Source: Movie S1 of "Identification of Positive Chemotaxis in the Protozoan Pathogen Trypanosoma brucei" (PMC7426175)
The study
The authors grow procyclic (tsetse midgut stage) T. brucei on semisolid agarose, where the parasites assemble into groups that move collectively ("social motility", SoMo). They film whole plates with or without a neighbouring colony of E. coli and compare how the groups move.

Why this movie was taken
It is the plate with parasites alone, without bacteria. The cells are the 29-13 procyclic line. There is no fluorescent marker; the plate is photographed over a light box. In the SoMo protocol, about 100,000 parasites in 5 µl are placed on 0.4% agarose medium in a 100 mm dish. The plate is turned upside down and imaged from its bottom side, so any handedness is mirrored compared with a view from above. Single panel; one still every 30 min for 162 h, starting 24 h after plating (about 24 to 186 h), played at 10 frames per second. No scale bar or clock is printed.

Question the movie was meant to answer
How do groups of parasites spread over the plate with time when no bacteria are present, and do their direction, shape, spacing or speed change?

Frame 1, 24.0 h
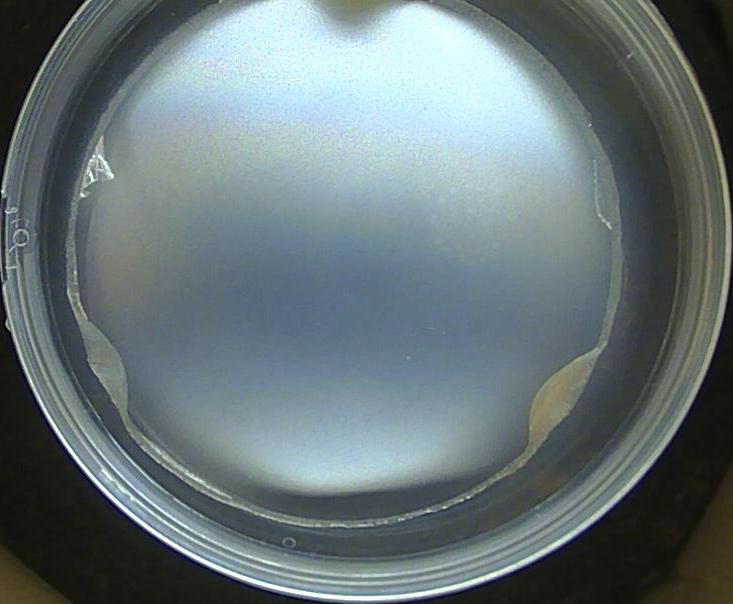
The system is a small community of procyclic *Trypanosoma brucei*, the tsetse midgut stage, living in the fluid film on a soft agarose surface. Each parasite swims with its flagellum tip leading; the flagellum runs along the cell body, and its beat drives the cell forward. On semisolid medium, other work shows that procyclics multiply at the inoculation site and then advance outward as multicellular projections. That behaviour depends on flagellar motility and is tuned by cAMP signalling in the flagellum. Projections from one colony usually avoid one another, and early procyclics are repelled by the acid their own glucose metabolism produces [PMC8807625]. With no bacteria here, any direction, curvature or spacing must come from the parasites and their surface, making this the baseline for the E. coli plates.

At 24 h the parasites have probably already gathered into separate groups. The unlabelled cells show up only where they are dense enough to scatter light, and haze, probably condensation on the plastic, veils most of them. Through it, a round patch off the plate's centre holds small denser spots, clearest along its rim, and I see no projections. At roughly one division a day during early plate growth [PMC8807625], 100,000 founders have barely doubled, so swimming and recruitment are likelier than division to have built such groups.

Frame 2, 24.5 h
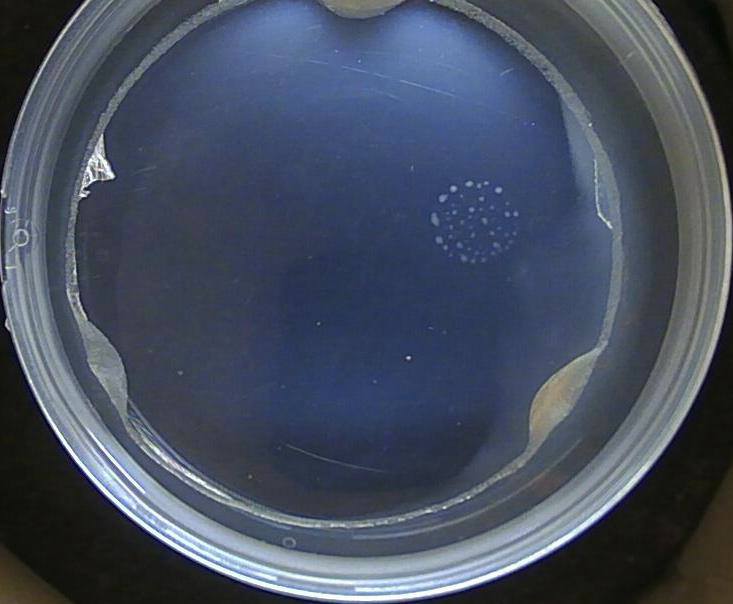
The parasites now stand out as about 50 discrete groups, filling a round patch that is probably the footprint of the inoculation drop. The haze has thinned between stills, so this is a clearer view and not a new assembly: the main rim groups were already faintly in these places, and 30 min is far too short for growth to build them.

The largest groups sit along the rim, with many smaller ones inside. Swimming cells probably collect where the fluid film ends, since surface tension resists their crossing it; outward flow as the drop was absorbed, or more nutrients at the edge, could also have enriched the rim. In other work on agarose, groups actively recruit neighbouring cells and merge into larger communities [PMC2813273], which would explain the unequal sizes, though no merging is visible here. No group has left the patch, so outward migration has not visibly begun.

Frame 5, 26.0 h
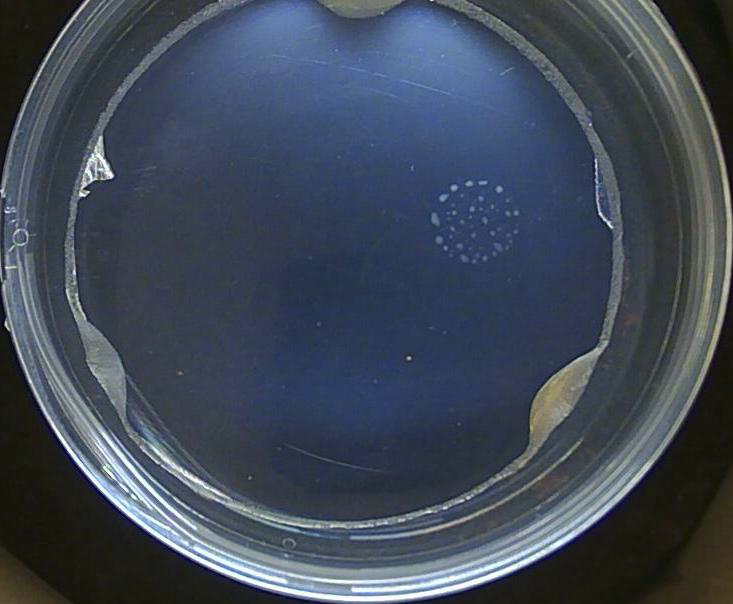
Two neighbouring parasite groups on the colony rim appear to have joined, the first sign in this movie of the merging I had only inferred. They are still separate at 25.0 h, form one short bar along the rim by 25.5 h, and are still joined at 26.0 h, so this is probably not flicker. Procyclics take many hours to divide, so growth alone is unlikely to have closed the gap this quickly. More likely, swimming cells bridged it, or the fluid films around the two groups touched and let the cells mix. The stills cannot separate these, or show whether one group moved toward the other.

The bar follows the rim rather than pointing outward, consistent with cells being held at a fluid edge, and it has not rounded up by 26 h. Almost every other group keeps its place and size, and none has left the patch, so the community is still consolidating rather than migrating.

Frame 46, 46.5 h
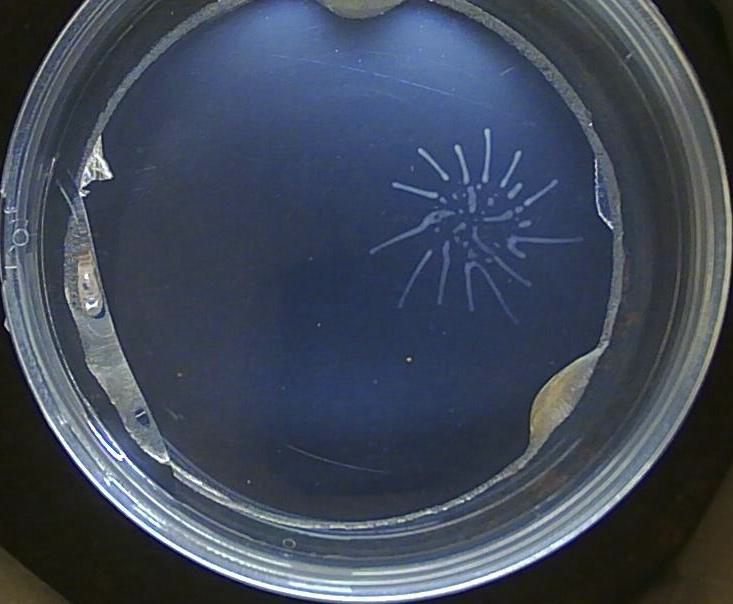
The community has switched from consolidating to migrating outward. Until about 33 h the rim groups mainly enlarge and some join; by 36 h a few bulge past the footprint, and by 43 h projections leave around most of the rim. Groups on one side start earlier and form thinner projections, perhaps because the fluid film differs there.

Taking the dish as 100 mm, the farthest tip advances about 0.8–0.9 mm/h from 39.5 to 46.5 h, without marked slowing. Growth alone is unlikely to drive this, yet it is far slower than single swimming procyclics. Cells probably mill within each group, with the front limited by how fast they wet new agarose.

About 15 projections stay separate and fairly evenly spaced, consistent with mutual avoidance, though rim spacing and radial divergence could suffice. Most tilt counterclockwise, so clockwise from above, hinting at a bias from chiral swimming. Inner groups elongate and join into streaks, some apparently feeding projections.

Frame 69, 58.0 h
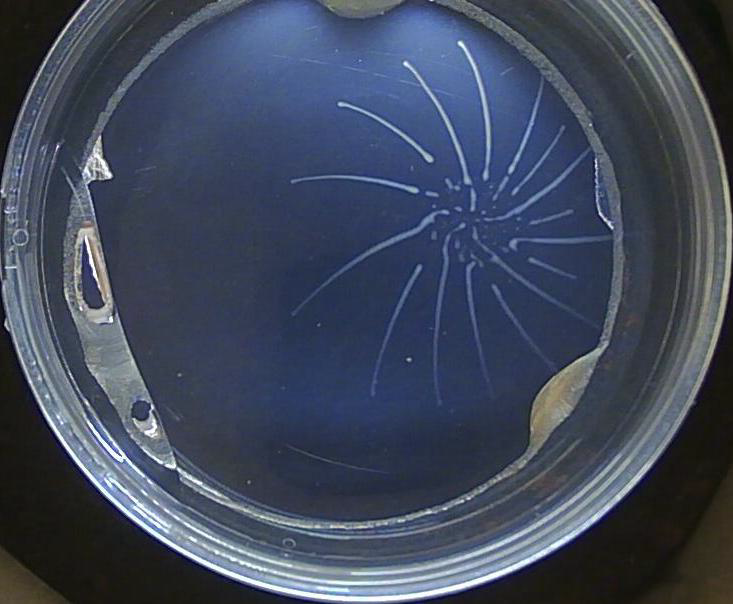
The parasite groups now migrate outward at a steady pace and share one handedness: nearly every long projection bends the same way as it advances, counterclockwise in this mirrored view, so clockwise from above. This strengthens the earlier hint of chirality. Tilt or drying would bend projections toward one side of the dish, and mutual repulsion has no handedness, so the bias probably comes from the parasites' helical, rotating bodies [PMC5308837] and flagellar beat, acting against the surface.

Unobstructed tips advance about 1.1–1.2 mm/h, with no obvious slowing, even though neighbours diverge widely. They neither visibly collide nor branch. On the nearer side, two projections cross the edge of the lit area and continue faintly beyond it, so that edge is not the end of the agarose. Late starters extend between longer neighbours.

Some projections have no visible link to the colony, and their rears shift outward while their tips outrun them. One lengthens about 2.5-fold, probably through division plus spreading of its own cells. Continuous supply from the centre therefore seems unnecessary, though a sparse, invisible cell trail remains possible.

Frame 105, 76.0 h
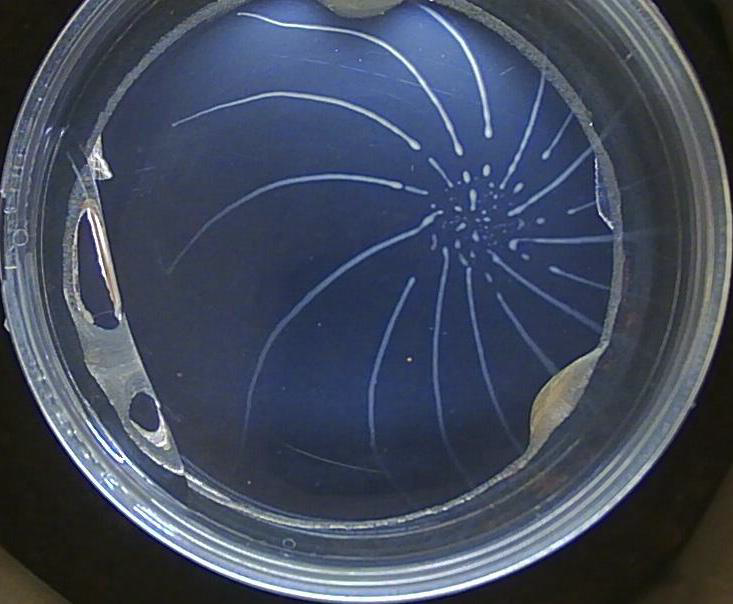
The parasite groups keep turning the same way long after leaving the colony, so the bias is probably renewed at each tip, by cells that steer to one side as they push forward, and not fixed at launch. On the open side, one tip swings about 45° further counterclockwise (clockwise from above) over roughly 22 mm, and tips there now advance at about 1.2–1.4 mm/h, slightly faster than before. That argues against nutrient limitation at the front so far. The laid-down paths barely shift, so curvature arises at the tip. On the nearer side, fronts continue faintly beyond the lit area, and the most advanced comes close to the dish wall by about 72 h.

The bias can be overridden: one projection running close to the edge of the lit area straightens, then bends slightly outward. Surface wetness or avoidance of its neighbour could explain this.

Near the footprint, streaks break into compact groups, and several projections' blunt rears retreat by 2–6 mm. Cells probably follow the front and gather there, although loss of trailing cells could contribute. Fronts nevertheless advance undiminished, strengthening the case that projections sustain themselves. Neighbours still do not visibly merge.

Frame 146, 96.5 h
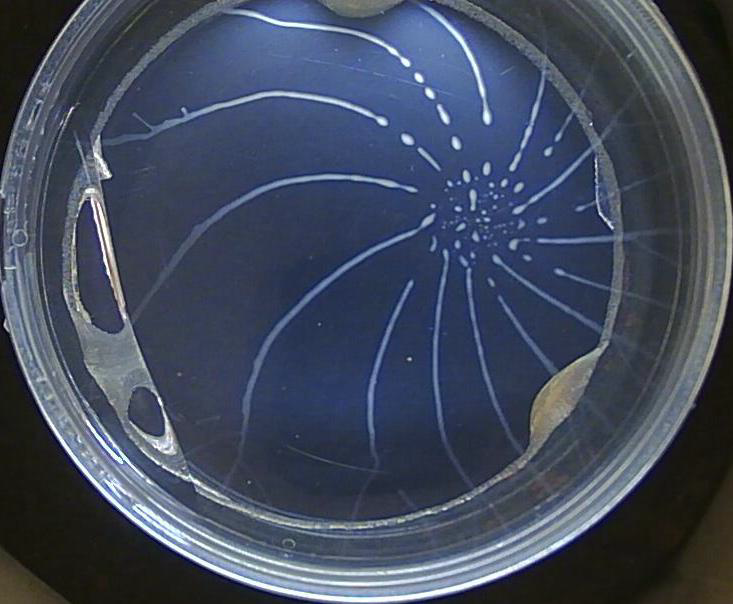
The parasites have begun to leave established projections sideways, on the convex side. Two long open-side fronts hold about 1.1–1.2 mm/h until they meet the edge of the lit area at roughly 82–86 h. Tracks elsewhere continue beyond that edge, so the agarose does not end there, but the dish wall is only millimetres further. One other projection sends out a new branch by about 83 h and loses its original outer stretch by 87 h. Another sheds an elongated group that has detached by 96.5 h and moves off at about 0.7 mm/h. One open-side track widens from about 0.65 to 1 mm before two spurs emerge. Division probably keeps adding cells behind fronts halted by the wall, which I infer, until they breach the lateral fluid edge. Wetter agarose or changed cell signalling could also release them. All leave opposite the usual turn, so crowding or local conditions may override the handed bias.

Near the colony, two projection rears break into rows of compact groups, 2–4 mm apart, that barely move once formed. Cells may be gathering locally, or a thinning fluid rivulet may be beading under surface tension. Rear breakup is not universal: another projection rejoins the streak behind it.

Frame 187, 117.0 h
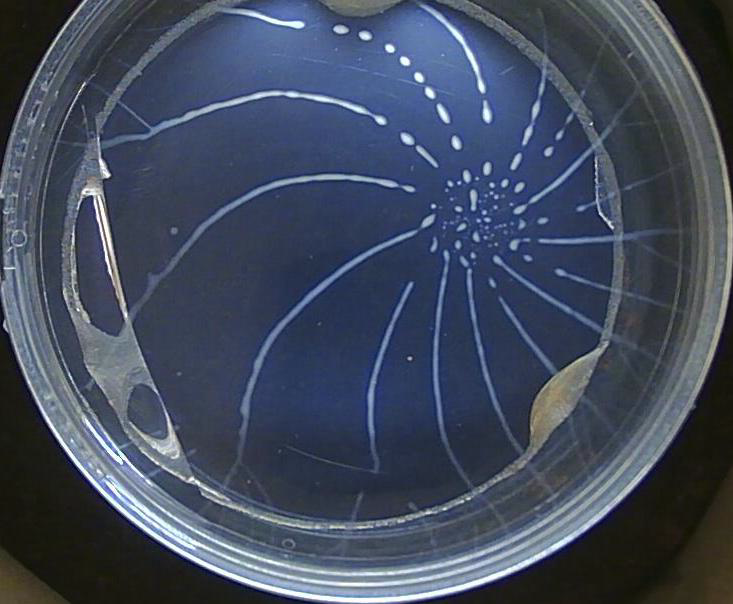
The parasites keep budding off new groups from the convex side of their projections. One of the two spurs stays attached, crosses the edge of the lit area by about 103.5 h and extends close to the dish wall by about 113 h. The other detaches by about 98 h and migrates away as a compact group at roughly 0.7 mm/h, so it was a departing group rather than a lasting branch. With no visible link behind it, it strengthens the case that groups propel themselves. The next projection sheds a small round group by 107 h, which only creeps, about 0.9 mm in 10 h, perhaps with too few cells or too little fluid to advance. From the same region a swelling travels outward along that projection at about 0.45 mm/h, suggesting that cells still stream along established tracks.

Elsewhere, one projection's rear retreats about 15 mm as it pinches into successive groups, 2.5–4 mm apart. A double-length piece separates at about 105 h and itself divides by about 111 h; the pieces round up and remain in place. This fits fluid beading from a free end, though local cell aggregation remains possible. Breakup is not confined to rears: the new branch on another projection loses its parent by about 112 h. Most projections on the opposite side stay continuous, so local surface or cell density probably matters.

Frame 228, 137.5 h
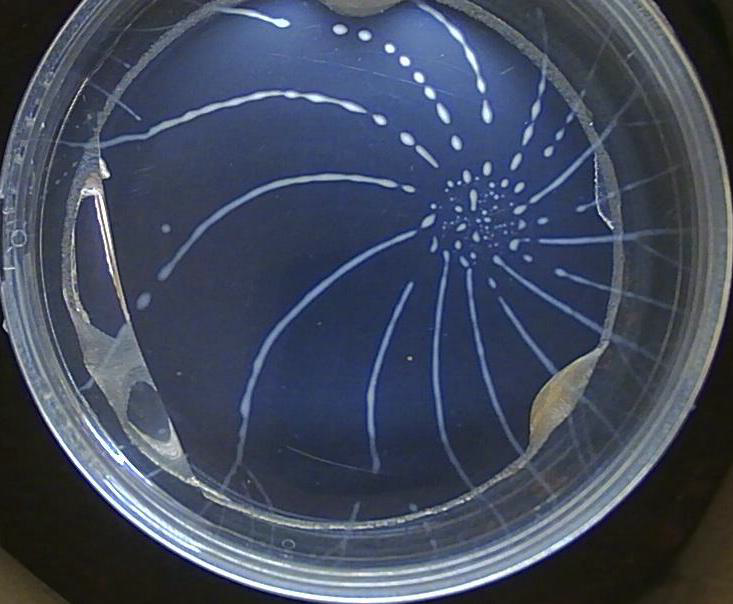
The parasites are reorganising existing projections more than colonising new agarose, and an outer stretch of one projection now pinches apart well away from any rear. On the projection with the travelling swelling, that swelling slows to about 0.2 mm/h and nears the edge of the lit area by 127 h. Its link to the stretch beyond that edge, which persists, is lost by 130.5 h, and the swelling separates from its parent by 134 h as an oval group that then barely moves. Cells probably drew together as the narrow fluid bridges on both sides thinned, as beading would predict; drying or cells drawn into the outer stretch could contribute.

Elsewhere, the attached spur loses its parent by 134 h, and another rear bead separates. One more rear retreats about 2–3 mm without leaving a group, so cells must withdraw or disperse there. The small shed group still creeps, about 1.2 mm further from its parent in 20 h, perhaps driven by residual avoidance. Its visible area grows by about half, probably through division plus spreading.

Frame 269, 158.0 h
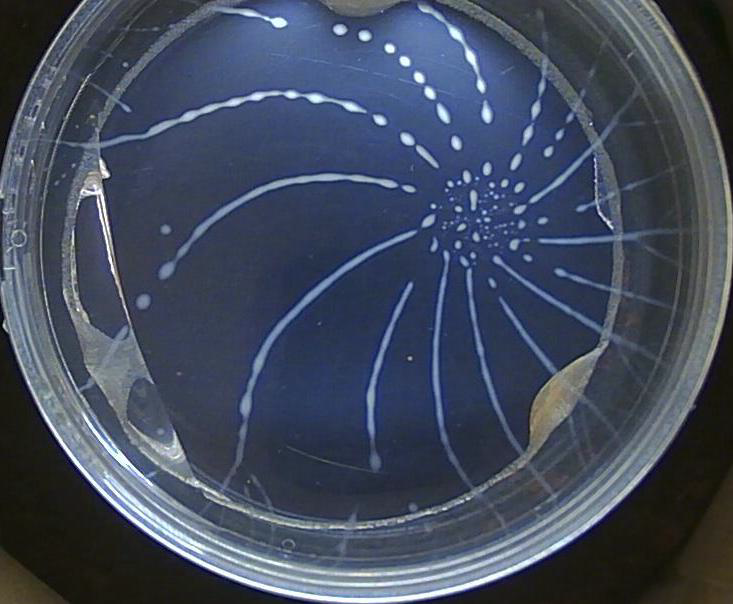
The parasite community has almost stopped migrating and is now redistributing along tracks it already occupies. One of the longest projections, only weakly uneven over its outer half at 137.5 h, gradually develops distinct bulges about 3–5 mm apart, at nearly fixed positions, while that stretch stays continuous. Their spacing overlaps that of the separated groups elsewhere, so beading also begins within intact projections and need not spread from a free end. A surface-tension instability of the fluid rivulet fits, with cells carried or swimming into the bulges, though local aggregation remains possible.

On two neighbouring projections, a terminal swelling rounds above a narrowing neck and a fixed swelling sharpens; neither pinches off. The detached oval group rounds up in place, while the small shed group has essentially stopped creeping. The detached spur's inner end withdraws about 2 mm toward its outer part and swells.

Wide agarose between projections stays uncolonised, so lack of space alone cannot explain the arrest; drying, depleted nutrients or mutual avoidance may contribute. The curved tracks persist, preserving the earlier handed migration.

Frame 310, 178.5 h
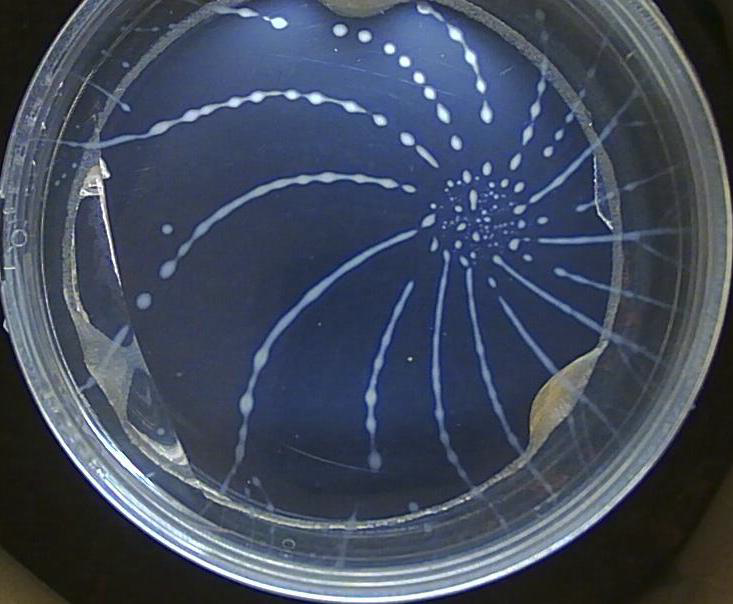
The parasites continue to redistribute within their existing projections, and periodic swelling now spreads to tracks that were smoother at 158 h. On one of the longest projections the bulges become more distinct. The next projection becomes scalloped, and three or four neighbours develop swellings, mainly along their outer halves. Spacing is roughly 3–6 mm.

Most swellings grow gradually in place, so cells probably enter them from the adjoining necks, while division may add more. Pinching also goes to completion once more: on the projection whose rear had broken into a row of groups, the terminal swelling separates from the outer stretch at about 166 h, keeping a short tail. Surface tension could set the pattern, but a free watery rivulet should bead far faster than over many hours. Pinned fluid edges, slow drying or active cell aggregation may therefore set the pace.

Separated groups hardly move, and several tracks nearer the colony's side of the plate remain smooth, so local fluid or cell density probably matters. No new outward front is evident, and the bare agarose between tracks stays uncolonised; the shared curvature persists as a record of earlier migration.

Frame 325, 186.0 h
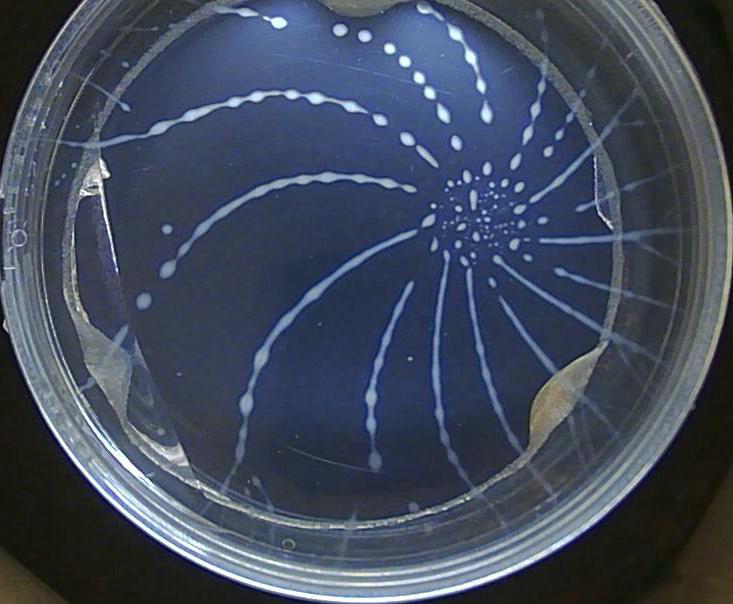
The parasites have essentially arrested as a migrating population; only slow redistribution along existing tracks remains. Over these 7.5 h, separated groups and track ends hold their positions, and no front enters the bare agarose. The bulges on the long curved projections sharpen at most slightly, and the neck behind one terminal swelling stays intact and hardly thins. The swellings' spacing is unchanged, as expected if fluid edges are pinned or cells are now less motile; drying and local aggregation remain alternatives. Stills this far apart cannot show whether cells still swim inside the groups, so arrest of the group need not mean arrest of the cells.

Without bacteria, then, these parasites spread as separate projections, established tips on the open side moving at about 1.1–1.4 mm/h, with a shared clockwise curvature seen from above, and later stall and bead. The retained curves suggest that handedness belongs to active advance, not to later rearrangement.

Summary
Procyclic trypanosomes, driven by their flagella, probably advance as groups by wetting new agarose while division adds cells. Already at 24 h they had probably assembled into discrete groups, about 50 by 24.5 h, the largest on the colony rim. Some merged, and from about 36 h rim groups bulged outward; by 43 h projections left most of the rim. Tips advanced at about 0.5–1.0 mm/h while emerging, then 1.1–1.4 mm/h on the open side, staying separate and curving one way.

By 76 h projection rears were retreating or breaking into compact groups. Fronts crossed the edge of the lit area, from about 57 h on the nearer side and 82–86 h on the open side; faint tracks beyond it show that the agarose continues. From about 83 h, branches, spurs and small groups left several tracks sideways, always on the convex side where visible, probably after fronts met the dish wall, which is too dim to confirm.

After about 117 h rearrangement dominated: tracks pinched or swelled at intervals, one swelling separating as late as 166 h. By 186 h visible group migration had nearly stopped. Individual cells and signalling were never visible.

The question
Mostly answered. Groups spread outward as about 15 separate projections (46.5 h), at 1.1–1.4 mm/h once established on the open side, assuming a 100 mm dish; that exceeds the mean 0.41 mm/h measured for another strain [PMC7987620]. Direction changes consistently: every measured track curves counterclockwise in this mirrored view, so clockwise from above, by 40–80° on the long open-side tracks and only about 10° on short ones. The study's other parasites-only plate (Movie S3) curves the same way. Neighbours diverge without visible collision. Shape changes from rounded groups to smooth arcs, then to beaded or separated tracks (96.5, 137.5, 186 h), while late migration nearly stops.

The cause is only partly answered. Shared handedness points to chiral cell motility, but avoidance, surface wetness and drying are untested, and effects of bacteria need the companion plates.

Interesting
1. Swellings form about 3–6 mm apart, both at free ends and within intact tracks. The pattern is clear here, but most tracks of Movie S3 stay continuous, so it depends on conditions. Slow beading of a pinned fluid film or cell aggregation could explain it. Compare killed or motility-deficient cells introduced into preformed tracks, varying humidity and agarose.

2. Projections without a visible link to the colony kept advancing undiminished, and one lengthened about 2.5-fold. Groups may sustain themselves by division and motility; I am moderately confident, as sparse cells could bridge the gaps. Cut projections behind the tip, or mark colony cells with a photoconvertible protein and see whether they reach it.

3. Two projections released compact groups from their convex side that migrated at about 0.7 mm/h; a third shed a small round group that crept about 2 mm and stopped, while its visible area doubled. Migration may need a minimum group size or fluid volume. Confidence is low, with three cases. Deposit groups of graded cell number and volume, and measure their speed and curvature.

